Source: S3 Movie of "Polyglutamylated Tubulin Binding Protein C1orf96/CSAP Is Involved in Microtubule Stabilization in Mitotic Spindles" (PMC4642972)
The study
The authors change the level of CSAP (Centriole, Cilia and Spindle-Associated Protein), which binds polyglutamylated microtubules, in cultured human cells by overexpression or siRNA depletion, and examine the mitotic spindle and its poles in fixed and living cells.

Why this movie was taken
It is one of three recordings (S2 to S4) of CSAP-overexpressing cells, to be compared with a control recording (S1). A stable U2OS line expressing GFP-α-tubulin (green, microtubules) and H2B-mRFP (red, chromatin) was transiently transfected with a CSAP expression plasmid; the text describes it as TrAP-tagged CSAP, which is not fluorescent, so CSAP itself is not seen. Imaging began 12 h after transfection, at 37 °C and 5% CO2 on a BioStation IM, one image every 5 min. Single panel, both colours merged. The printed clock runs from 13 h 40 min to 21 h 35 min (rounds 165 to 260 of 289); its zero is probably the start of recording. Printed scale bar 10 µm.

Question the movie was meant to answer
How do microtubules and chromosomes behave over time as a cell with excess CSAP goes through mitosis?

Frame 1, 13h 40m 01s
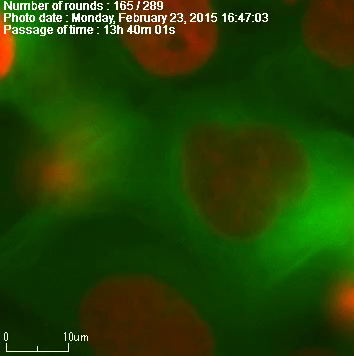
These are U2OS osteosarcoma cells, in which H2B-mRFP marks chromatin and GFP-α-tubulin marks microtubules along with unpolymerised tubulin. In interphase, microtubules radiate largely from the centrosome and organise the cytoplasm. At mitotic entry the duplicated centrosomes separate, chromatin condenses, the nuclear envelope breaks down, and a normally bipolar spindle captures and aligns the chromosomes. Other work shows that spindle and centriole microtubules carry polyglutamylated tubulin, which CSAP binds. The experiment asks whether excess CSAP disturbs the spindle or its poles. CSAP is not fluorescent here, so this frame cannot show how much any one cell carries.

The central cell is still in interphase, probably about 25 h after transfection. Its nucleus, some 20 µm across, holds dim, spread-out H2B with no condensed chromosomes, and tubulin is largely kept out by an evidently intact envelope. There is no spindle. Tubulin is densest beside the nucleus, next to a shallow indentation, with a few fibres running along the cell edge. That could be where the centrosome gathers microtubules, but a thicker part of the cell or an overlapping neighbour would look similar in widefield. The sharply focused neighbours are also in interphase; the compact, blurred H2B bodies may be rounded or dying cells above the focal plane.

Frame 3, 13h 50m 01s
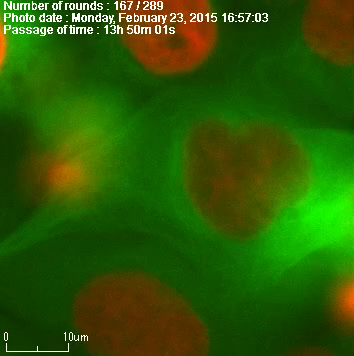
The central cell stays in interphase over these ten minutes. Tubulin is still mostly kept out of its nucleus, so the envelope is holding, and no spindle or pair of separated asters has formed. H2B looks slightly more speckled, but there are no condensed threads, so this is not evidence of prophase. Tubulin appears brighter beside the nucleus, but signal rises in the neighbours too, so this probably reflects exposure or scaling rather than new microtubule assembly.

The nucleus now shows a clearer notch on the side away from the tubulin-rich region, with some tubulin signal inside it. Microtubules or a centrosome pressing on the envelope could make such a fold; in other cells, dynein on the envelope pulls on microtubules before breakdown. However, a lobed nucleus is common in U2OS, and a small focus change could sharpen an existing fold. A neighbouring interphase nucleus shifts about 1 µm, as expected of a living, motile cell. Nothing yet reveals an effect of CSAP.

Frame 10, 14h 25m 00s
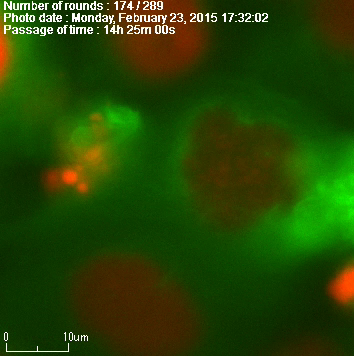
The central cell remains in interphase or at most very early prophase. Tubulin is still excluded from its nucleus, and no separated asters or spindle have formed. Its H2B becomes slightly more granular up to 14 h 20 min. That could be early condensation before mitosis, but there are no distinct threads. The indentations persist, so they are real folds in the nucleus rather than a passing focus effect.

The abrupt change at 14 h 25 min is a focus shift, probably upward: the flat neighbouring nuclei blur together while the raised bodies sharpen. The central nucleus keeps some texture and outline, so it probably extends higher than its neighbours, which would fit a cell starting to round up, though a thicker cell would look the same.

One raised body now resolves into several compact H2B globules with clumped tubulin, as expected of a fragmented apoptotic cell that was already there. The tubulin-rich area beside the central nucleus also resolves into lumpy material at this level, favouring a thick or overlapping cell over a centrosomal array. Whether excess CSAP contributed to the death cannot be told.

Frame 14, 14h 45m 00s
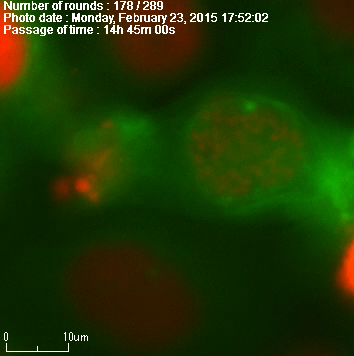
The central cell has entered mitosis: its chromatin condenses through prophase, and the nuclear envelope has probably broken down by 14 h 45 min. H2B coarsens from fine grains into short threads by 14 h 40 min, then separate clumps, many near the former nuclear edge, where chromosomes often attach to the envelope. The barrier seems to start failing at 14 h 40 min: tubulin within the nucleus, a little over half the cytoplasmic level until 14 h 35 min, rises to about two thirds and then nine tenths. The nuclear folds have disappeared, though out-of-focus cytoplasm in a thickening cell could add to that signal.

A compact tubulin focus at the nuclear notch strengthens steadily to 14 h 40 min. It is probably a centrosome nucleating more microtubules, which supports the earlier idea that a centrosome sat in this fold. A much smaller tubulin spot lies over the nucleus about 6 µm away at 14 h 30 min and is lost by 14 h 40 min. It could be a second centrosome on the upper nuclear surface; a fainter patch at the opposite edge could also mark a second pole, but no bipolar spindle is visible yet. The cell margin draws in around the chromosomes, consistent with mitotic rounding. Nothing here can yet be attributed to excess CSAP.

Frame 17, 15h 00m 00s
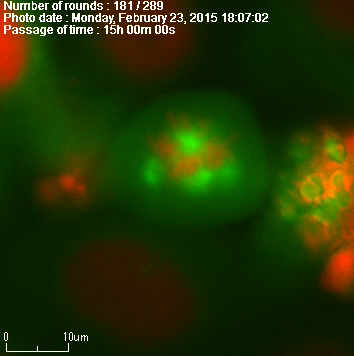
The central cell is now clearly in prometaphase, building what looks like a multipolar spindle. Its chromosomes collapse into a mass about 10 µm wide by 14 h 50 min, confirming that the envelope has broken down. The suspected centrosome strengthens as a compact tubulin focus against them. The other tubulin concentrations begin differently: curved, partly looped bundles lie at a distance from the chromosomes, then draw inward and compact. By 15 h 00 min there are about four foci, with chromosomes between and around them and no single plate. My earlier idea of just one second pole is too simple.

The bundles are probably interphase microtubules that resisted disassembly and were gathered by motors such as dynein. Excess CSAP stabilising or bundling them would fit, but extra centrosomes could also contribute, and without a centriole marker these foci cannot be called centrosomal. Normal prometaphase can also show transient extra foci. The cell has rounded beside a fragmenting, vesiculated neighbour.

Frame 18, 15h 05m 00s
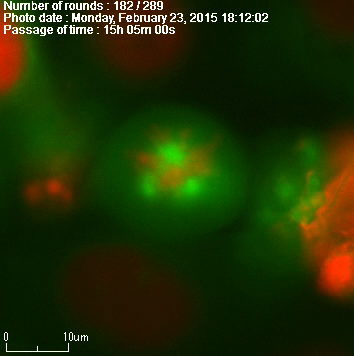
The central cell is still in prometaphase, and its spindle poles appear to be consolidating: about four tubulin foci become three, set in a triangle with sides of roughly 6–7 µm. The two neighbouring foci on the lower side have probably merged, because one compact focus now sits where there were two. Motors such as dynein and HSET cluster poles this way in other cells, but one focus could instead have dispersed or left the focal plane.

The chromosomes lie between each pair of foci, with some around the far side of the strongest one. Several arms point outward, as expected when microtubules and chromokinesins push arms away from a pole. This arrangement suits a tripolar spindle better than a tilted bipolar one, and there is still no single plate.

The cell has become rounder and shifted about 2.5 µm while flat interphase neighbours stayed put, consistent with weakened adhesion, though nearby dead-cell debris shifts too. Excess CSAP remains only a possible cause of the extra poles.

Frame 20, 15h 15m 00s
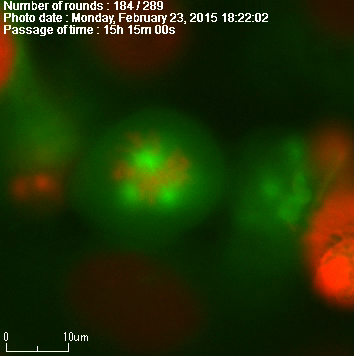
The central cell holds a three-poled spindle through these ten minutes instead of resolving it into two poles. The three tubulin foci keep their triangle, still about 6–6.5 µm apart, so the poles are neither drawing together nor being pushed apart, probably because inward and outward motor forces nearly balance. Their persistence weakens the idea of purely transient foci, and the fourth has not returned, which fits a merger without proving it.

The chromosomes tighten into a rough Y between the poles, and the long outward arms shorten. This suggests that kinetochores are being pulled by competing poles toward shared midzones. Some chromosomes remain beyond the strongest pole, so alignment is incomplete and no sister separation is visible. Unattached kinetochores would keep the checkpoint active. At about 30 minutes after probable envelope breakdown, this cell already lags the study's control cell, which forms a plate within about 10 minutes of breakdown and separates its chromatids at about 20–25 minutes.

The rounded cell shifts another 4 µm or so, more than nearby debris, consistent with loose adhesion. The role of CSAP remains unresolved.

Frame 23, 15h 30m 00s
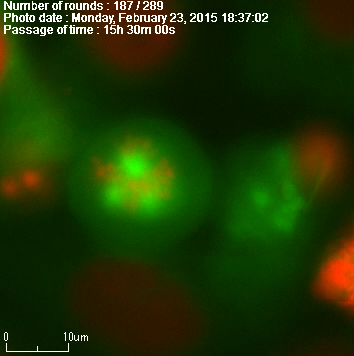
The central cell remains in prometaphase with its three-poled spindle and shows no anaphase about 45 minutes after probable envelope breakdown, roughly twice the 20–25 minutes the study's control cell needs. The tubulin foci keep their spacing of roughly 6 µm, so the poles are still neither clustering into two nor spreading apart. The two lower poles become broader, perhaps through a small tilt or focus change. Their tubulin does not rise relative to the cell's own cytoplasm, so the brighter image is display scaling and not half-spindle growth.

The chromosomes keep their rough Y: a curved band lies between the strongest pole and the other two, with a branch between those two, and an arc lies around the far side of the strongest pole. This is the arrangement expected when three half-spindles share chromosomes, not a single plate. I called the arc unaligned, but because it persists its chromosomes could instead be shared with a fourth pole out of focus, or ring a pole seen partly end-on. Unattached kinetochores probably keep the checkpoint active.

The cell drifts about 2 µm together with raised debris on both sides, so this movement says little about its own adhesion.

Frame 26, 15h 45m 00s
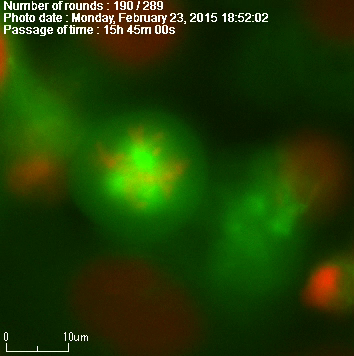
The central cell remains arrested in prometaphase about an hour after probable envelope breakdown, its three-poled spindle neither resolving into two poles nor entering anaphase. The tubulin foci stay about 6 µm apart and turn together by only about 10°, as if kinetochore fibres and crosslinked microtubules hold them as one unit.

The chromosomes become more star-shaped: by 15 h 45 min, distinct spokes point outward around the spindle, and their overall spread grows slightly, to about 14 µm. Polar ejection forces probably push the arms out while kinetochores face the poles. The spokes also fan around the far side of the strongest focus, with no fourth focus beyond them. This favours a pole ringed by chromosomes, perhaps seen partly end-on, over a hidden extra pole. No paired groups of chromatids move apart, so the spokes are not evidence of anaphase.

A persistent checkpoint signal is the likely cause of the delay, but neither it nor CSAP's contribution is visible here.

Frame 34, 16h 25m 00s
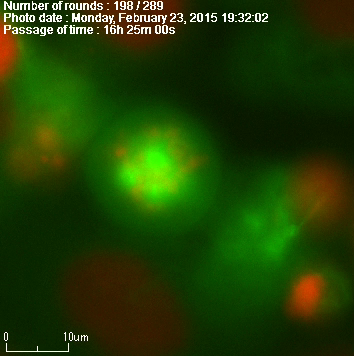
The central cell is still held in prometaphase about 1 h 40 min after probable envelope breakdown, with no anaphase. This is a prolonged arrest: the study's control cell separates its chromatids about 20–25 minutes after breakdown. Its three poles persist and turn together by another 15° or so, supporting the idea of a mechanically linked unit. The two weaker poles come slightly closer, from about 5.7 to 5 µm, while the distances to the strongest pole hardly change. That could be slow inward clustering or simply tilt.

The chromosomes keep much of their star shape, still spread over some 13–14 µm, with long arms pointing outward at least to 16 h 20 min, although several of the spokes shorten toward 16 h 25 min. One compact clump now lies apart, outside the pole triangle, and is probably unaligned. Persistent faulty attachments probably sustain the checkpoint. Excess CSAP over-stabilising microtubules remains a plausible cause, but extra centrosomes are not excluded.

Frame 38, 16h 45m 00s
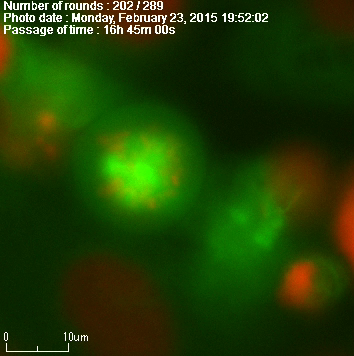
The central cell is still arrested in prometaphase about two hours after probable envelope breakdown, but its three-poled spindle is reorganising. From about 16 h 30 min the lower pole weakens, though it remains recognisable at 16 h 45 min, and the strongest pole moves toward the middle of the chromosomes. From 16 h 35–40 min fainter tubulin lobes appear on the opposite side of that central pole. The two strongest foci lie about 5–6 µm apart and are joined by tubulin, with weaker lobes on both flanks. The spindle is therefore still multipolar and has not clustered into two poles. Poles may be splitting or losing focus, but a tilting spindle would also bring some into view and carry others out.

The chromosomes lose their Y and form a ragged ring some 13 µm across around the central focus, with shorter, separate clumps between the tubulin lobes. The formerly isolated clump is no longer distinct from neighbouring chromosomes. Continued condensation during arrest could shorten the arms; loosening sister cohesion is possible but cannot be resolved here. With no plate or separating chromatid groups, kinetochore attachments are probably still faulty and the checkpoint active; CSAP's role remains unproven.

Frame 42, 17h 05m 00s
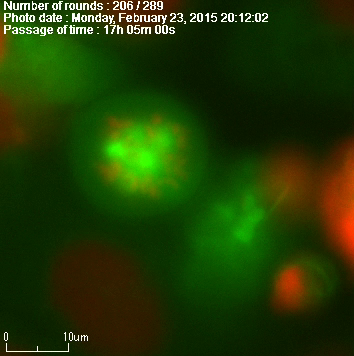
The central cell is still arrested in prometaphase about 2 h 20 min after probable envelope breakdown, and its spindle is clearly multipolar. The two strong tubulin foci remain about 5–5.5 µm apart and become more distinct. The lower pole fades from view, while the lobe on the opposite side of the central focus sharpens from about 16 h 55 min into a third, weaker focus some 4–5 µm away, with a still fainter lobe beside it. These poles may have split from existing ones: in arrested RPE1 cells, pericentriolar material begins to fragment within about an hour of extra delay (PMC5474744). They may equally be tilting in and out of focus as the spindle turns.

The chromosomes keep their ragged ring, about 14 µm across, with no plate and no separating chromatid groups; some clumps lie between the lobes, as expected when each lobe is a pole. Competing poles probably keep kinetochore attachments faulty and the checkpoint active. Excess CSAP could disturb pole cohesion or microtubule stability, but neither is shown directly here.

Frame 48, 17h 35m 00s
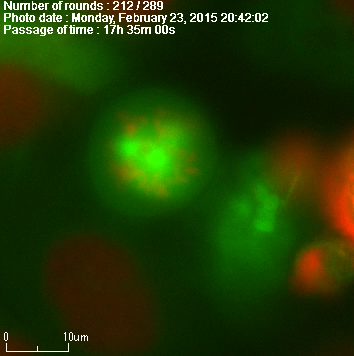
The central cell is still arrested in prometaphase about 2 h 50 min after probable envelope breakdown, and its spindle has still not settled into a bipole. The third tubulin focus stays recognisable to 17 h 30 min, some 4–5 µm from the central one, and blurs only in the image at 17 h 35 min, when nearby chromosomes blur too. Tilt or focus therefore explains this dimming at least as well as loss of the pole. The fainter lobe beside it fades earlier, by about 17 h 30 min. The spindle has thus held at least three poles for half an hour or more, so competing poles and not a brief extra focus are probably what keeps it from becoming bipolar.

The two strong poles remain about 5 µm apart, and the chromosomes still form a ragged ring some 13–14 µm across, with clumps in the gaps between the tubulin lobes and no plate or separating chromatid groups. Tubulin remains concentrated in the spindle and the cell stays round, so there is no sign of mitotic exit or death. The checkpoint is therefore probably still active; whether excess CSAP sustains the faulty spindle cannot be told here.

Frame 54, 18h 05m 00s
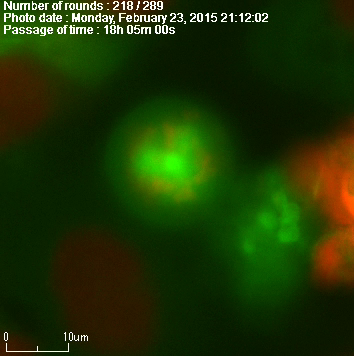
The central cell is still arrested in prometaphase about 3 h 20 min after probable envelope breakdown, with three tubulin lobes still visible. The third focus is distinct again at 17 h 40 min and persists as a weaker lobe about 4–5 µm from the central one, so its blurring at 17 h 35 min was temporary. Meanwhile the two strong poles look less separate: the gap between them narrows from roughly 5 to 4 µm, and by 18 h 05 min the outer focus has become a broad, dimmer patch joined to the bright central one. Inward motors such as dynein or HSET may be drawing these poles together, or the outer pole may be losing its focus. The chromosomes beside it blur at the same time, so tilt or a lower focal position could produce much of this.

The chromosomes still surround the central tubulin mass in a ragged ring about 13 µm across, with one radial clump in the notch between the outer and third lobes. That favours a compact multipolar spindle over a bipole and gives no sign of a plate or anaphase. The rounded cell drifts about 2–3 µm alongside the vesiculated neighbour. Checkpoint arrest probably continues; CSAP's role stays untested here.

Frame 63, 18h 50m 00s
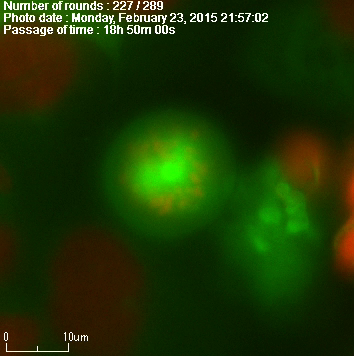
The central cell is still arrested in prometaphase about 4 h 5 min after probable envelope breakdown, and its spindle looks increasingly compact. Tubulin gathers in one broad central mass that keeps two side lobes: the former outer pole, now diffuse and about 4 µm away, and the third pole, about 4–5 µm away and recognisable until about 18 h 40 min. Neither has separated again nor fully merged. Inward motors or loss of pole focus remain the likely causes, but vertical overlap is possible.

The chromosomes lie mostly around the edge in a ring some 12–13 µm across. The radial clump between the two side lobes shortens and broadens but stays in the notch between them, so chromosomes still mark a boundary between poles. The rest of the ring resembles how chromosomes gather around clustered poles when no antiparallel midzone can align them. By 18 h 50 min the ring looks more like small, separate clumps, perhaps from continued arm shortening or loosening sister cohesion, though focus alternates between frames and single chromatids cannot be resolved.

There is no anaphase, re-spreading or fragmentation, so checkpoint arrest probably continues. A neighbouring interphase nucleus moves several micrometres, showing that living cells nearby remain motile.

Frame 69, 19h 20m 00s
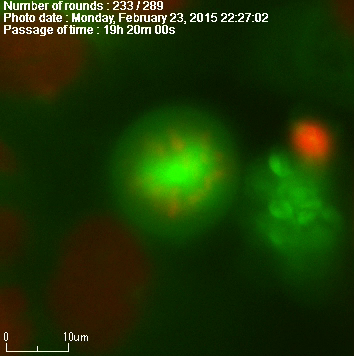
The central cell is still arrested in prometaphase about 4 h 35 min after probable envelope breakdown, and its spindle remains a collapsed tubulin mass. The side lobe is still recognisable at 19 h 05 min, then blends into the centre. By 19 h 20 min one bright core remains with diffuse shoulders on both sides. The weaker pole may finally be merging or losing focus, but these lobes have faded before, so tilt or overlap remains possible. The chromosomes still surround the core in a loose ring about 13 µm across, with no plate or separating groups. The cell also remains round and unfragmented, so checkpoint arrest probably continues; CSAP's role is no clearer.

Beside it, a raised H2B body narrows and brightens gradually, then abruptly at 19 h 10 min, to a compact mass about 6 µm wide. This could be chromatin condensing in a dying cell, but the adjacent vesiculated cell changes appearance at the same moment, so debris moving through focus is more likely.

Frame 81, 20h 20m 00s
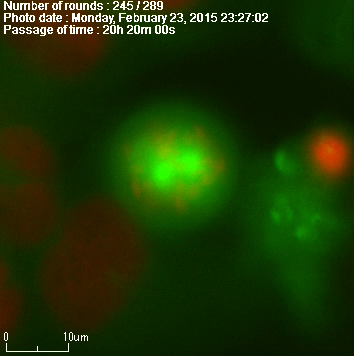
The central cell is still arrested in prometaphase about 5 h 35 min after probable envelope breakdown, but its compact spindle opens again into separate poles. From about 19 h 40 min the broad tubulin mass becomes lobed, and between 19 h 45 min and 20 h 05 min three foci form a V, each arm about 4–5 µm long. One arm then dims, leaving two strong foci about 5 µm apart by 20 h 20 min with a diffuse shoulder. Outward motors such as Eg5 may have pushed clustered poles apart, or weakened poles may have refocused or split; rotation of vertically stacked poles would look similar. The final merger I suggested at 19 h 20 min was therefore temporary or only apparent.

Two dominant poles still do not make a working bipole. The chromosomes remain in separate clumps spread over some 14 µm, mostly around the outside of the foci, with a file of clumps in the notch of the V and no plate or separating groups. Faulty attachments therefore probably persist and keep the checkpoint active. The cell stays round and unfragmented, showing neither mitotic exit nor death. Excess CSAP could impair pole cohesion, but this remains untested.

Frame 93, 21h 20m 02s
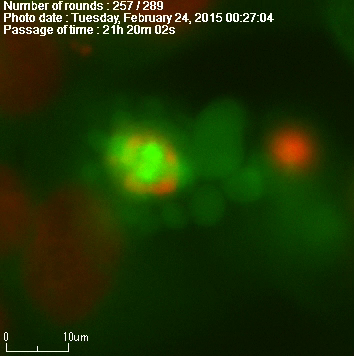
The central cell abandons its stable arrest about 6.5 h after probable envelope breakdown and begins to bleb, without any visible anaphase. From about 20 h 25 min one of its two tubulin foci becomes dominant, and by 20 h 30 min many chromosomes ring it at a diameter of about 9 µm, as around a pole seen end-on. From 20 h 50 min the chromosomes draw together, shrinking from about 14 to 10 µm across, before the outline puckers at 21 h 10 min and breaks into large blebs by 21 h 20 min, the biggest roughly 8 by 13 µm. The blebs carry dim, even tubulin and no visible H2B, as expected of cytoplasm pushed out where membrane detaches from a contracting cortex.

H2B also becomes nearly twice as bright relative to a neighbouring nucleus between 20 h 40 min and 21 h 20 min, so the chromatin is probably compacting around the persisting tubulin core. Death in mitosis would fit: Mcl-1 falls during long arrest (PMC4868679), and caspase-activated ROCK1 drives apoptotic blebbing (PMC11139034). Aberrant mitotic exit is the rival reading. In two other CSAP-overexpressing cells of this study, blebs or large protrusions at the end of arrest are followed by a smoother outline, and one of them pulls its chromosomes apart. Excess CSAP could contribute through the faulty spindle, though phototoxicity or transfection stress is not excluded.

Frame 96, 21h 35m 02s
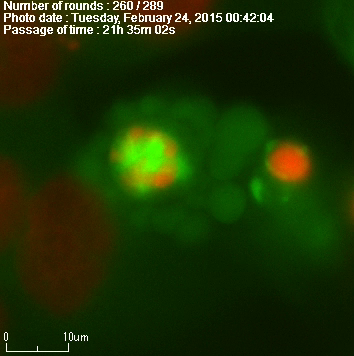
The central cell keeps blebbing violently to the end of the movie, about 6 h 50 min after probable envelope breakdown, and its fate is still open between death in mitosis and an aberrant exit. Its blebs remodel between successive images: the largest rounds to about 10 µm by 21 h 25 min, then elongates again by 21 h 35 min, while smaller ones change around the cell. This suggests that actomyosin is still contracting. The blebs retain diffuse tubulin behind smooth edges, so the membrane has probably not yet ruptured.

The chromosomes have fused, at this resolution, into a thick, nearly continuous ring about 9–10 µm across around a lobed tubulin core, with no visible H2B in the blebs. H2B keeps brightening relative to a neighbouring nucleus, so compaction is still going on. That favours dying chromatin, but it has not collapsed into smooth balls, and chromosomes also pack together at mitotic exit. The core probably contains persisting spindle microtubules, but aggregated tubulin would look similar. The compact neighbouring H2B body sharpens through refocusing.

This cell therefore links a disorganised, multipolar spindle to prolonged arrest and a violent, undivided end. The control cell, by contrast, divides promptly; attributing the difference to CSAP needs more cells.

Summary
During mitosis, centrosomes, motors and kinetochore fibres normally build a two-poled spindle, and the checkpoint delays anaphase until chromosomes are properly attached. The followed U2OS cell is in interphase at 13 h 40 min, with tubulin kept out of its nucleus. Its chromatin condenses by 14 h 40 min and its envelope has probably broken down by 14 h 45 min. Curved tubulin bundles draw inward to give about four foci at 15 h 00 min and three at 15 h 05 min, with chromosomes in a rough Y between them. This form lasts until about 16 h 30 min. The poles then rearrange but stay multipolar: two strong foci with a weaker third from about 16 h 55 min, a compact lobed mass by 18 h 50 min, three foci again at 19 h 45 min, and two dominant ones at 20 h 20 min. The chromosomes go from the Y to a ragged ring, never a single plate, and no anaphase follows, probably because faulty attachments keep the checkpoint active. From about 20 h 50 min the chromatin draws together and compacts, and from 21 h 10 min the cell puckers and blebs. It is dying in mitosis or leaving it abnormally when the movie ends.

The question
This movie answers the question partly. It shows clearly that this cell condenses its chromosomes but builds a disorganised, multipolar spindle (15 h 05 min, 16 h 25 min). It never aligns its chromosomes on one plate or visibly separates them, and they ring a broad tubulin mass at 18 h 50 min. It blebs after more than six hours of arrest, with compacted chromatin around a tubulin core (21 h 35 min). The control cell (S1) forms two poles and a plate within about 10 minutes of envelope breakdown and starts anaphase at about 20–25 minutes. The other CSAP-overexpressing cells (S2, S4) also form disordered spindles, and stay arrested for about two and four and a half hours. That agreement makes a CSAP effect more likely but does not prove it: CSAP is invisible, these are single selected cells, the control was filmed on another day, and dying cells lie nearby. Single-plane widefield also leaves exact pole numbers uncertain, and checkpoint activity is inferred.

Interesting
1. Extra foci arise from curved tubulin bundles lying away from the chromosomes (14 h 50 min to 15 h 00 min). Similar bundles surround the chromosomes in S2 but are not seen in the control. Some poles may therefore form from stabilised, gathered microtubules without centrioles. Confidence is moderate for the inward movement and low for the origin. Live centrin and pericentrin markers, with dynein inhibition, would test this.

2. The visible pole arrangement keeps changing through the arrest without becoming bipolar. Clustering and outward forces may be competing across weakly focused poles, and long arrest itself fragments centrosomes in RPE1 cells (PMC5474744), but tilt could mimic this; confidence is low to moderate. Fast three-dimensional imaging with centrin, plus HSET or Eg5 inhibition, would separate these.

3. The chromosome spokes become short, separate clumps from about 16 h 35 min. From 20 h 50 min the chromatin tightens before the first blebs and H2B roughly doubles in brightness relative to a neighbouring nucleus. Prolonged condensation or cohesion fatigue could explain the first change, and apoptotic compaction or chromosome packing at abnormal exit the second. Confidence is low for cohesion loss and low to moderate for apoptosis, because blebbing in S4 subsides into a smooth outline. Chromosome spreads with paired-kinetochore staining, and live caspase and cyclin B reporters, would test these.

